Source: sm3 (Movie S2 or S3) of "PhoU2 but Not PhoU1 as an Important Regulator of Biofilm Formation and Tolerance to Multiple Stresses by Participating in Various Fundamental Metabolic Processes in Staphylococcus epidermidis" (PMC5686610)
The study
The authors delete either of two phoU-like genes, phoU1 or phoU2, in the biofilm-forming clinical strain S. epidermidis 1457, and test growth, biofilm formation and stress and antibiotic tolerance.

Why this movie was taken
It belongs to a set following biofilm formation under flow in a BioFlux 1000 microfluidic plate. The strains studied are the parent, ΔphoU1, ΔphoU2, and ΔphoU2 carrying either a phoU2 plasmid or the empty plasmid. The file has no strain label; by file order it is probably ΔphoU1 or ΔphoU2, but this is unsure. Bacteria were seeded into the channel, left 1 h at 37°C, then fed TSB medium at a shear of 0.15 dyne/cm². The single grey panel appears to be bright-field, with no coloured marker. Images were acquired every 10 min, so 97 frames would span about 16 h if none were omitted. No clock or scale bar is printed.

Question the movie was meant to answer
How does the amount of bacterial material in the channel change over time under flow in this strain?

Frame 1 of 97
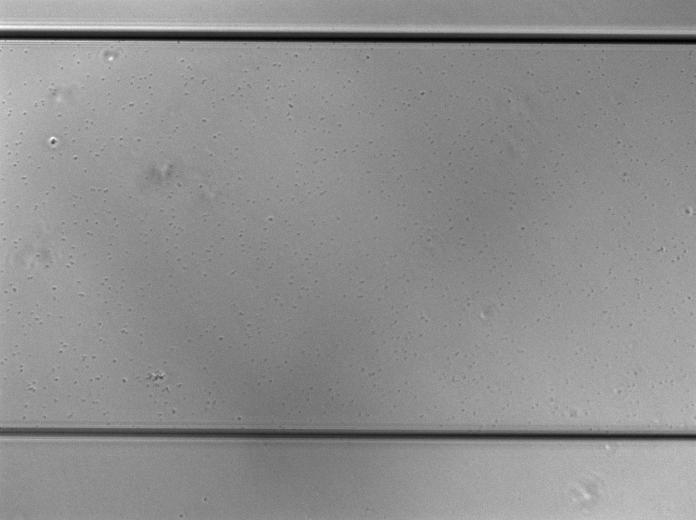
The channel floor holds a founding population of Staphylococcus epidermidis, attached but not yet a biofilm. Small dark specks, mostly single or in twos and threes, are scattered between the two channel walls with bare surface around them; at this magnification each could be one coccus or a small cluster. One larger clump near the lower wall may have settled already aggregated. Contrast comes from refraction, so the frame cannot separate live from dead cells or reveal matrix.

These cocci cannot swim, so they stay where they land or are carried. In other work, surface proteins such as AtlE help them stick, and strain 1457 then binds daughter cells together with the polysaccharide PIA, alongside proteins and extracellular DNA. Flowing TSB feeds the cells and removes waste, while shear strips weakly held ones, so the material retained reflects growth plus attachment minus detachment.

In other bacteria, PhoU restrains phosphate uptake and signalling, and its loss can disturb metabolism. The experiment asks whether losing one PhoU homolog, if this is a mutant, changes that balance. Since cells are already spread along the channel, a later shortage of biofilm could not be put down simply to a lack of initial attachment, though comparing strains would require matched seeding densities.

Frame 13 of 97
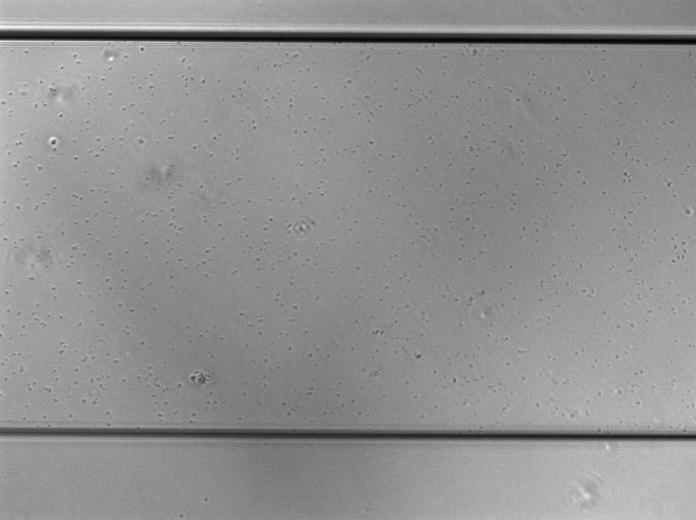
The attached cocci hold their places but hardly multiply. More than four in five isolated specks stay at the same spot to frame 13, and nearly all are still single or paired. Their count rises from about 600 to 775 by frame 4, partly because they come into sharper focus, then levels off near 800. At the stated interval this is about 2 h, enough for several doublings by healthy S. epidermidis in rich medium, so retained daughters should already form clusters. The cells may be in lag, dormant or growing slowly, or their daughters may be washing away; the movie cannot yet tell which.

Adhesion is not permanent for the clump near the lower wall. It creeps along the channel, probably downstream, then jumps between frames 10 and 11, becoming rounder and more compact and leaving scattered cocci where it had been. Cell–cell bonds, possibly PIA or surface proteins, therefore seem to hold its core while surface bonds give way under shear.

Two small groups farther downstream build up from about frame 9, by division, capture or both. An out-of-focus aggregate sits mid-channel at frame 13 where none was one frame earlier, so it arrived with the flow rather than grew there.

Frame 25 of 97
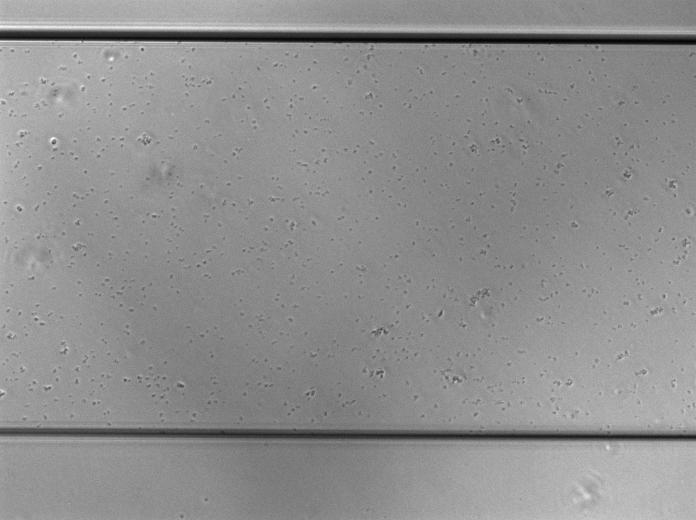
Some attached cocci are now building microcolonies, so accumulation has begun at scattered sites. Little changes at first, but from about frame 19 several small groups in the downstream half near the lower wall enlarge step by step where they sit, as does one near the upper wall. Their visible area doubles roughly every 1 to 3 h. This gradual growth in place favours division with daughters retained, probably by PIA or other matrix, though captured cells could add to it.

The large clump near the lower wall slides farther downstream and is gone by frame 17, and the out-of-focus mid-channel aggregate is gone by frame 14. Being clumped therefore did not secure them: cohesion without firm surface anchorage leaves an aggregate to be carried off by flow. The two small groups noted earlier stayed and grew, so they were footholds.

Most cocci remain single or in small groups about 4 h in, and about 85% of the isolated ones keep their places through this interval. They are therefore held but not visibly accumulating, through slow division, dormancy or death, or loss of daughters. The uneven growth argues against lag alone, but without the parent strain it cannot be called a mutant defect.

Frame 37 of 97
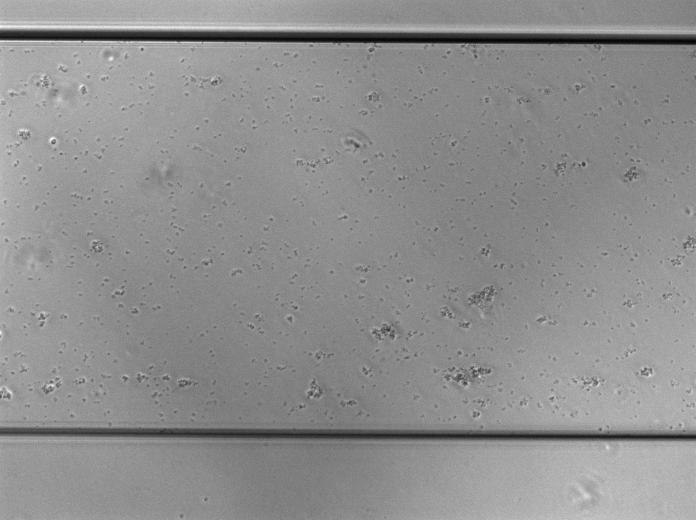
The biofilm is accumulating in patches, because microcolonies grow but flow keeps removing some of them. Several colonies in the half nearest the lower wall enlarge where they sit and gain many cocci over about 2 h, as expected if dividing cells keep their daughters.

The main loss comes in one 10 min step. Between frames 33 and 34 about eight small colonies leave together, including one toward the upper wall that had grown in place, so growth in place did not guarantee the secure foothold I inferred earlier. Most scattered cocci stay. Such synchronous loss fits a brief flow surge or a passing aggregate better than independent failure of each anchor, and raised colonies probably felt more drag than cells lying flat.

Some released material is recaptured. A colony near the lower wall has begun to slide downstream by frame 33; at frame 34 its site is empty and the colony just downstream is suddenly larger, too fast for division. A blurred aggregate newly lodged farther along, near the upper wall, could be the lost upper colony, though this is a guess.

The count of isolated cocci stays level, so large areas remain bare. Weak surface anchorage may limit coverage as much as slow growth does.

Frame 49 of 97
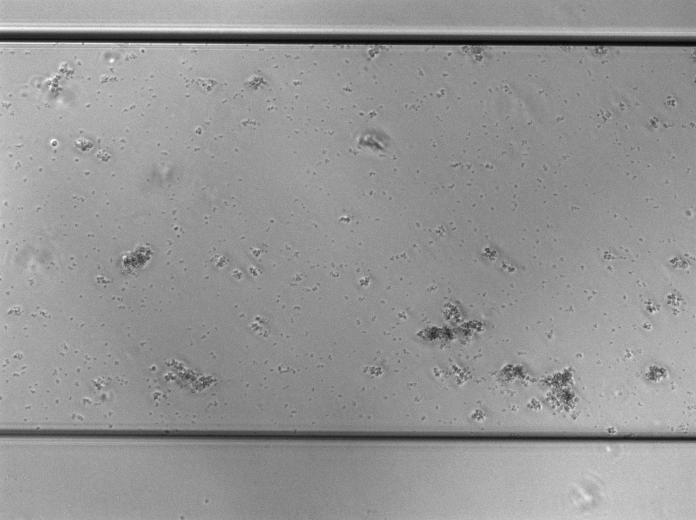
The biofilm now builds up largely by reorganisation: colonies grow, break, roll or slide along the channel, and lodge against one another. A mid-channel colony darkens and thickens between frames 39 and 45 while creeping downstream, and by frame 49 it has joined two smaller neighbours. Nearer the lower wall, a colony stretches and splits, a sizeable aggregate appears just beyond it by frame 45, too abruptly for division, and the leading fragment merges with it by frame 49.

The shared direction of creep makes shear the likely driver. PIA or other matrix could hold cells together while surface bonds slip or re-form; lodged colonies may also act as obstacles that catch drifting ones.

Losses continue. Another colony splits by frame 43, and by frame 44 both halves have left while a row of similar clumps lies farther downstream, so they probably slid there. Large aggregates elsewhere appear and vanish within a few frames.

At about 8 h, retained material has risen in a few thick clumps, but isolated cocci are about a tenth fewer and most of the floor is bare. Net gain is therefore a poor measure of local growth: exported cells go uncounted, and clumps carried in are counted.

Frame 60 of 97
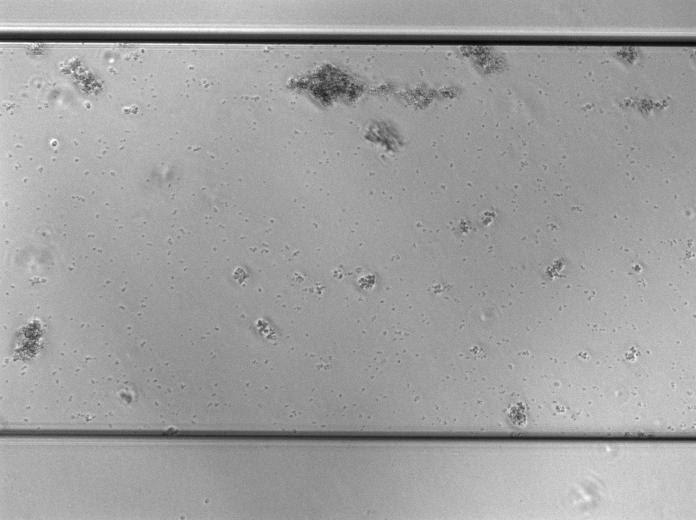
The biofilm loses its thickest patches and rebuilds elsewhere, so detachment and recapture, more than steady division, set the amount retained. The colonies that had lodged together in the half nearest the lower wall are gone by frame 51, and another there shrinks, then disappears by frame 55. Joining neighbours therefore did not stabilise them. Larger clumps probably feel more drag than their few surface bonds can hold.

Near the upper wall, aggregates string out along the channel by frames 55 and 56, then give way to one dense mass at frame 57. That is too fast for division, so drifting clumps have probably piled together, held by PIA or other matrix. From frame 59 the mass puts out a tail on its downstream side, which by frame 60 is a long thin chain. Shear has probably drawn cells out of its edge, although a few small clumps just downstream could have joined the chain.

Slower growth continues beneath this: a few small mid-channel colonies and an out-of-focus one, perhaps attached at another height, enlarge in place. Near 10 h, single cocci remain sparse and most of the floor is bare.

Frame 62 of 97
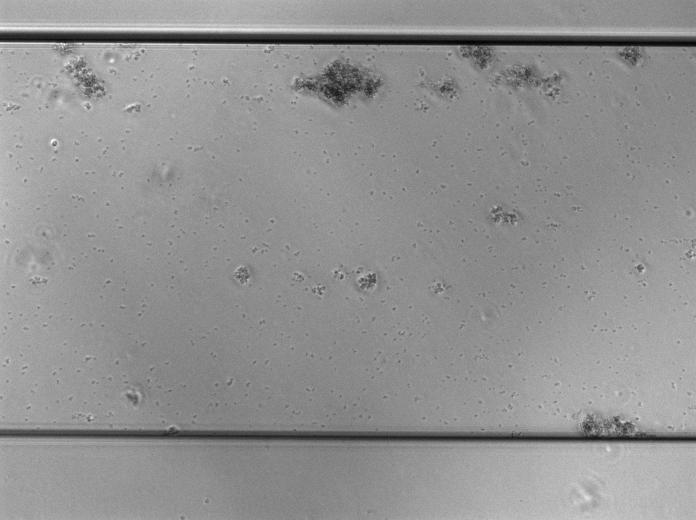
The biofilm is losing colonies from the half nearest the lower wall within about 20 minutes, because surface bonds are probably breaking under shear faster than growth can replace what leaves. Two colonies there first slide along the channel, and by frame 62 both have left those places, along with the largest upstream colony and several smaller ones. A new clump is lodged against the lower wall farther along. It appeared too fast for division and has probably caught some of the released material, perhaps including an aggregate that entered upstream at frame 61.

Near the upper wall, the dense mass creeps only slightly, while its downstream chain pulls away along the flow and breaks into pieces. Stretching and then breaking in this order supports the idea that shear drew the chain from the mass. The blurred colony beside the mass also disappears by frame 62.

Two mid-channel neighbours slide together and merge by frame 61. Other small mid-channel colonies and many single cocci hold, so local anchorage, as well as size, probably decides what stays.

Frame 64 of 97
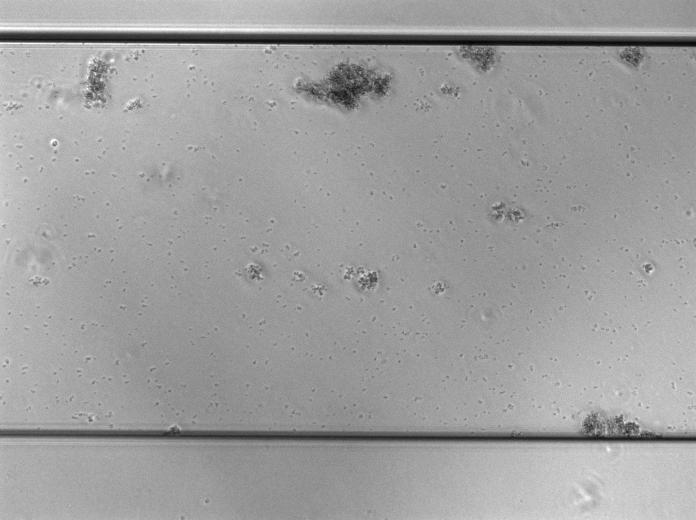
The biofilm is shedding the downstream chain near the upper wall, while the dense mass behind it deforms but keeps its hold. By frame 63 one fragment has moved farther along and thinner material remains behind it; by frame 64 nearly all the chain has gone, leaving a small remnant. This supports loss along the flow direction, although it cannot prove the chain came from the mass.

The mass's upstream tail stays put as its body and leading edge shift slightly downstream, so it stretches from an anchored end. Staphylococcal biofilms are viscoelastic in other work, and PIA-rich matrix probably lets this one yield before it breaks. Upstream, another colony swings and compacts as it moves, probably pivoting on a few attachments.

Mid-channel, one colony creeps downstream and a small cluster closes on its neighbour, while a two-lobed colony opens a gap, so contact need not become lasting cohesion. The wall-lodged clumps hold, perhaps because flow is slower there and the wall offers extra contact.

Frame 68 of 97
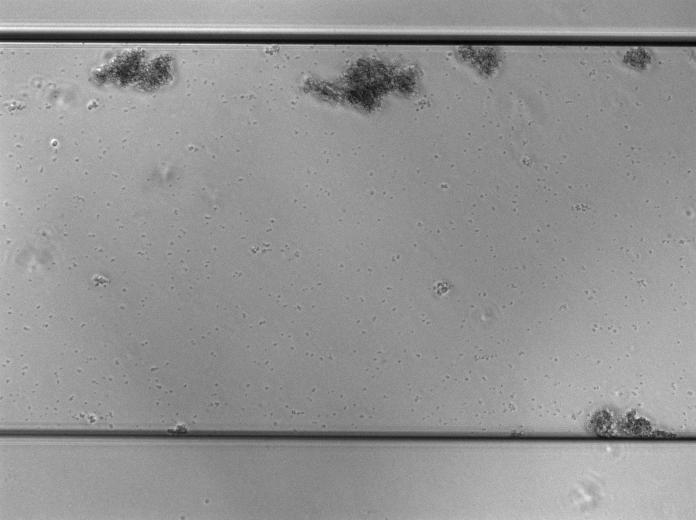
The biofilm loses most of its mid-channel colonies in one step while keeping the large masses near the walls. The colonies hold with only small shifts through frame 67, then nearly all are gone by frame 68. One downstream survives, and another small cluster now sits farther along, probably having slid there. Such synchronous loss fits a brief flow surge or a passing aggregate sweeping through better than independent ageing of each anchor. Most scattered cocci stay put, so raised colonies probably felt more drag or collision than single cells lying close to the surface.

Near the upper wall, the upstream colony is lost by frame 66, and a larger mass occupies nearly the same region by frame 67. Division cannot explain that, so it was probably carried in from upstream. The older dense mass stretches further, its leading edge advancing more than its tail, consistent with the yielding matrix proposed earlier. Near 11 h, retained biomass increasingly reflects imported and wall-associated material, so it is a poor measure of local growth.

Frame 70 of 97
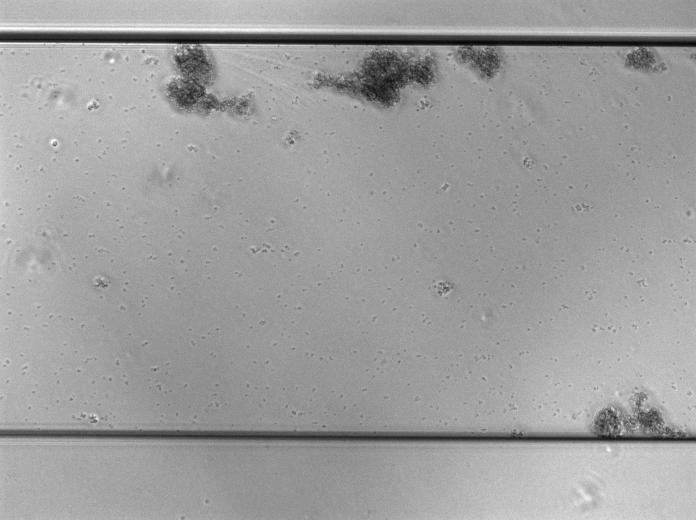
The upstream mass near the upper wall is moving and rearranging as one cohesive body. By frame 69 its probable successor lies farther downstream, with two lobes turned across the channel and one against the wall. Shear has probably rolled or pivoted it until the wall caught it, though a 10 min gap cannot exclude replacement by another aggregate. A loose piece sits behind it at frame 69, and by frame 70 that piece is gone and a tail extends downstream. The mass may have caught the piece or drawn out its own edge. Faint persistent streaks beyond it could be matrix threads, but could also be marks on the surface.

The older dense mass now advances at its tail as well as its front, so its anchor slips; stretching alone no longer explains its movement. The neighbouring wall-lodged clump holds. Along the lower wall, a downstream clump gains a lobe toward mid-channel while a small upstream one is lost by frame 70. Scattered cocci show no clear increase, so accumulation remains confined to aggregates.

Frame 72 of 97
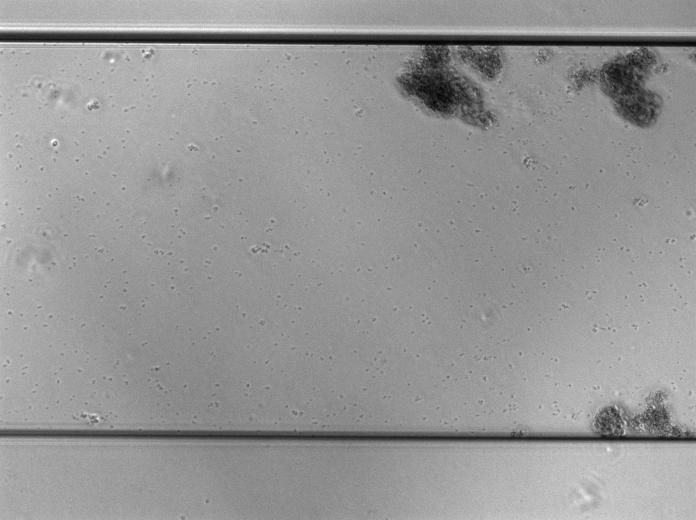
The biofilm undergoes another sudden, channel-wide detachment near 12 h. Both upper-wall masses creep only slightly through frame 71, then by frame 72 both old sites are empty and two similar masses lie downstream in the same order, about equally displaced. The simplest reading is that they slid or rolled together, reshaping as they went, though replacement from upstream is possible. The first now abuts the wall-lodged clump, which holds, and the second occupies the site of the next clump downstream, so resident clumps probably act as catch points.

Several small mid-channel colonies go in the same step, while a few others and most scattered cocci remain. This again fits a brief flow surge or collision better than gradual weakening.

The faint streaks between the masses vanish too, so they were probably matrix threads attached to them, making the surface marks I suggested unlikely. Such tethers may even have coupled their movement.

Along the lower wall, the upstream clump holds while its neighbour's lobes draw together, a cohesive rearrangement without clear growth.

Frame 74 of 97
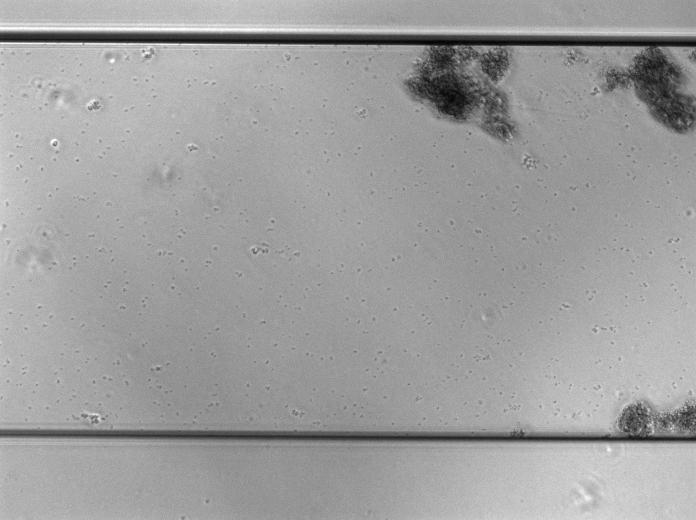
The wall-associated biofilm is yielding to steady shear by stretching and slipping, without another mass detachment. Near the upper wall, the upstream mass barely moves at its rear while its leading lobe extends downstream and away from the wall, and the neighbouring wall clump shifts only slightly. Firmer anchorage at the rear and wall, with cohesive matrix between, could produce this. The downstream mass slides farther, its upstream tail still attached, and starts leaving the field, so less of it in view does not mean cells were lost.

Along the lower wall, the rounded clump slides too, mostly after frame 73, while its neighbour flattens toward the wall and stretches into a thin bridge. Wall contact therefore slows movement but does not fix clumps in place.

Faint streaks reappear downstream of the first mass, consistent with drawn-out matrix threads, though unlabelled imaging cannot confirm their composition. One small mid-channel cluster is lost by frame 73; most cocci remain without clear increase.

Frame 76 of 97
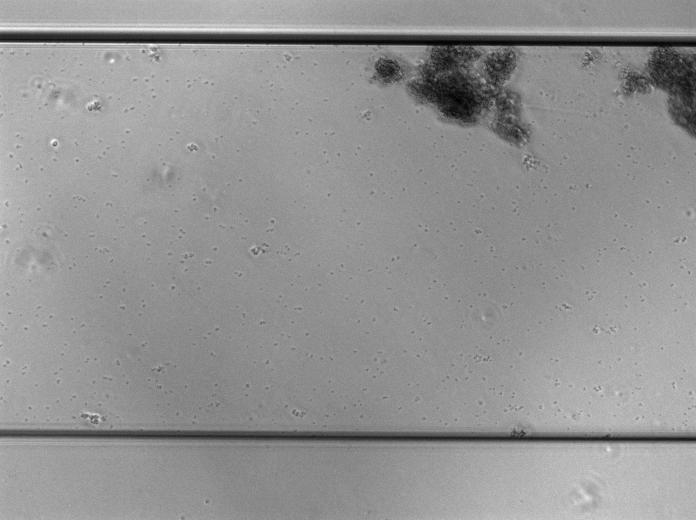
The biofilm loses its lower-wall clumps while an aggregate arrives upstream along the upper wall, so export and import continue side by side. The rounded clump and its stretched neighbour both leave view by frame 75. Their thin bridge may have let one pull the other along, but they may only have slid beyond the field. The upper-wall masses barely move in that step, so a local anchorage failure or collision fits better than a channel-wide surge.

The new aggregate appears by frame 75, too abruptly for division. By frame 76 a rounder, darker one, probably the same body rolled by shear, lies almost against the upstream mass. This looks like the start of capture, though adhesion is not yet shown.

That mass holds its rear while its leading lobe creeps toward a small stationary cluster, and a streak trails downstream from it, again consistent with matrix. The downstream mass and its tail slip further out of view. Scattered cocci show no clear increase.

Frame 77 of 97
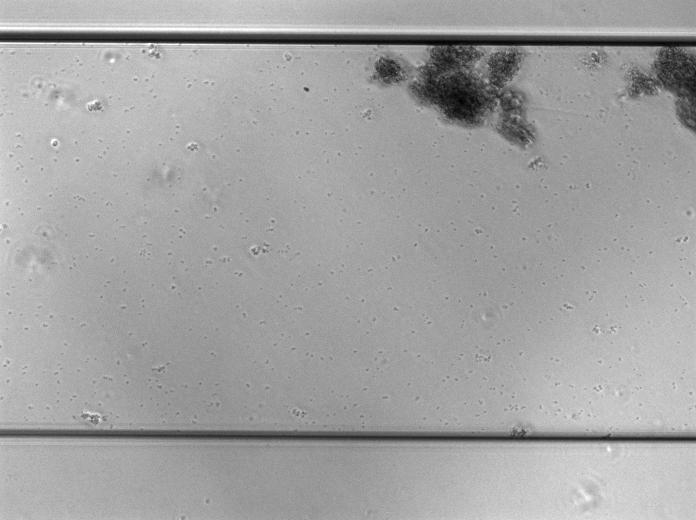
The upper-wall biofilm keeps yielding slowly to shear, with no detachment in this step. The upstream mass holds its rear and wall contact while its dense core and leading lobes creep downstream. This gradient again points to stretching from an anchored end, probably with matrix bonds slipping and re-forming.

The aggregate that arrived behind it keeps its place. It probably has its own surface attachment or a hidden link to the mass, so capture remains unproven.

The small cluster ahead of the leading lobe, which I called stationary, now slides a similar distance downstream while nearby cocci stay put. A gap remains between them, so unseen matrix may couple them, or shear may simply move both. The streak persists beyond the lobe, in keeping with a drawn-out thread.

The downstream mass and its tail slip a little farther out of view. Scattered cocci show no clear increase, so this interval redistributes biomass rather than visibly adding to it.

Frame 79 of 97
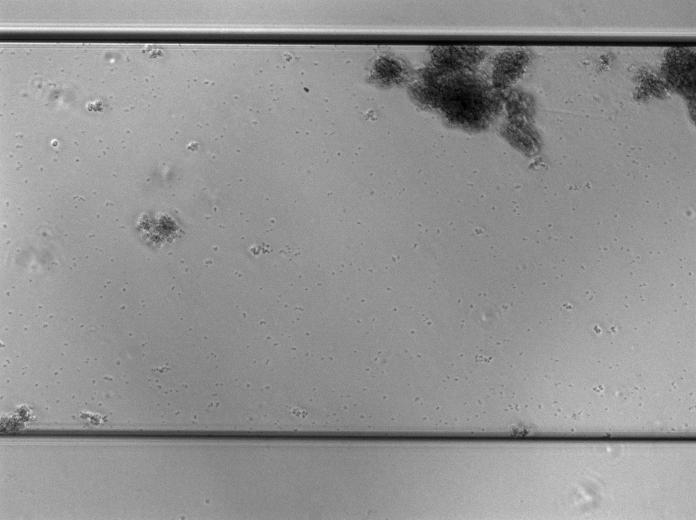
The channel gains biomass mainly by import: near 13 h, two aggregates appear upstream by frame 79, one mid-channel and one against the lower wall. Neither was there at frame 78, so division cannot account for them. They were probably shed from biofilm upstream and caught on the surface or wall, although one image cannot show whether they are firmly attached.

The upper-wall mass keeps stretching, its rear nearly fixed while the core and leading lobe creep downstream until the lobe's tip reaches the small cluster ahead. That cluster now holds still, so contact came from the lobe catching up, which weakens the matrix coupling I suggested. The aggregate behind the mass stays put and almost touches it, but a bond remains unproven.

Farther along, another small cluster and the downstream mass slide in the flow direction, the mass moving further out of view. Scattered cocci show no clear increase, so local growth still adds little visible cover.

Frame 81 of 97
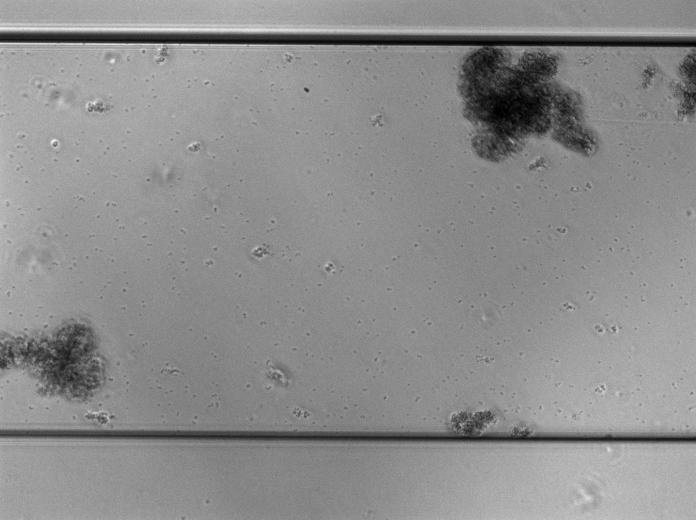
The biofilm's anchorage is failing again while new material arrives, so import still controls how much is retained, now past 13 h. By frame 80 both aggregates that I thought had been caught upstream are gone, so any hold they had was brief. A clump now sits far down the lower wall beside a small resident cluster. It could be the lower-wall aggregate, carried on and stopped there, or a different arrival.

The upper-wall mass barely moves until frame 80, then slips downstream as a whole by frame 81, rear included. The separate aggregate behind it has vanished as a new lobe appears on the mid-channel side, so it may have been swept in and fused, though rotation of the mass could also produce that lobe. The leading lobe passes the small cluster, which stays put, so contact created no lasting bond.

Upstream, a large aggregate enters by frame 81 with a tail stretching back out of view, too abruptly for division. Scattered cocci mostly stay, without clear increase.

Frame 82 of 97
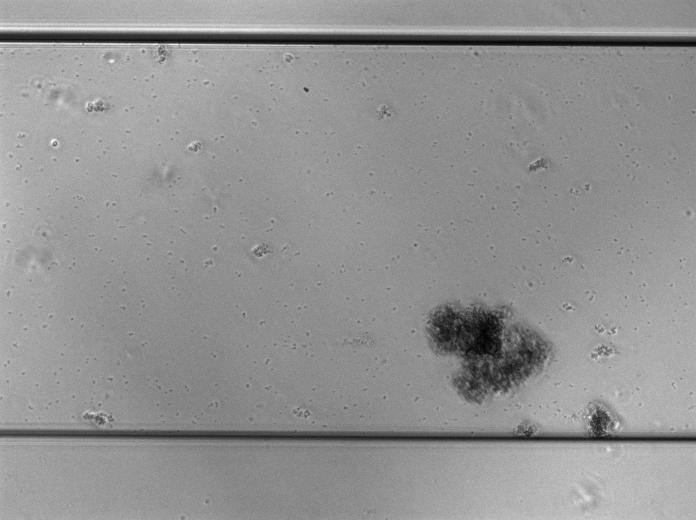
The biofilm loses its long-held upper-wall mass in a single interval near 13.5 h, along with the mass downstream and the small cluster between them. Only faint blurred traces remain on the vacated wall, so surface bonds probably failed before cohesion did. The slip seen one frame earlier may have been the start of that failure. The streak beyond it disappears too, again consistent with a matrix thread.

A large two-part aggregate now sits well downstream in the lower half. It is probably the tailed aggregate that had just entered upstream, since that site is empty, though the released mass or a new arrival is possible. Small clusters between the two sites are gone and a faint patch of cells lies there, so it may have swept some away and shed others.

Along the lower wall, the larger clump has probably slid past its small neighbour, which holds. The cluster once touched by the leading lobe and most scattered cocci also stay, so low-lying cells again outlast thick masses.

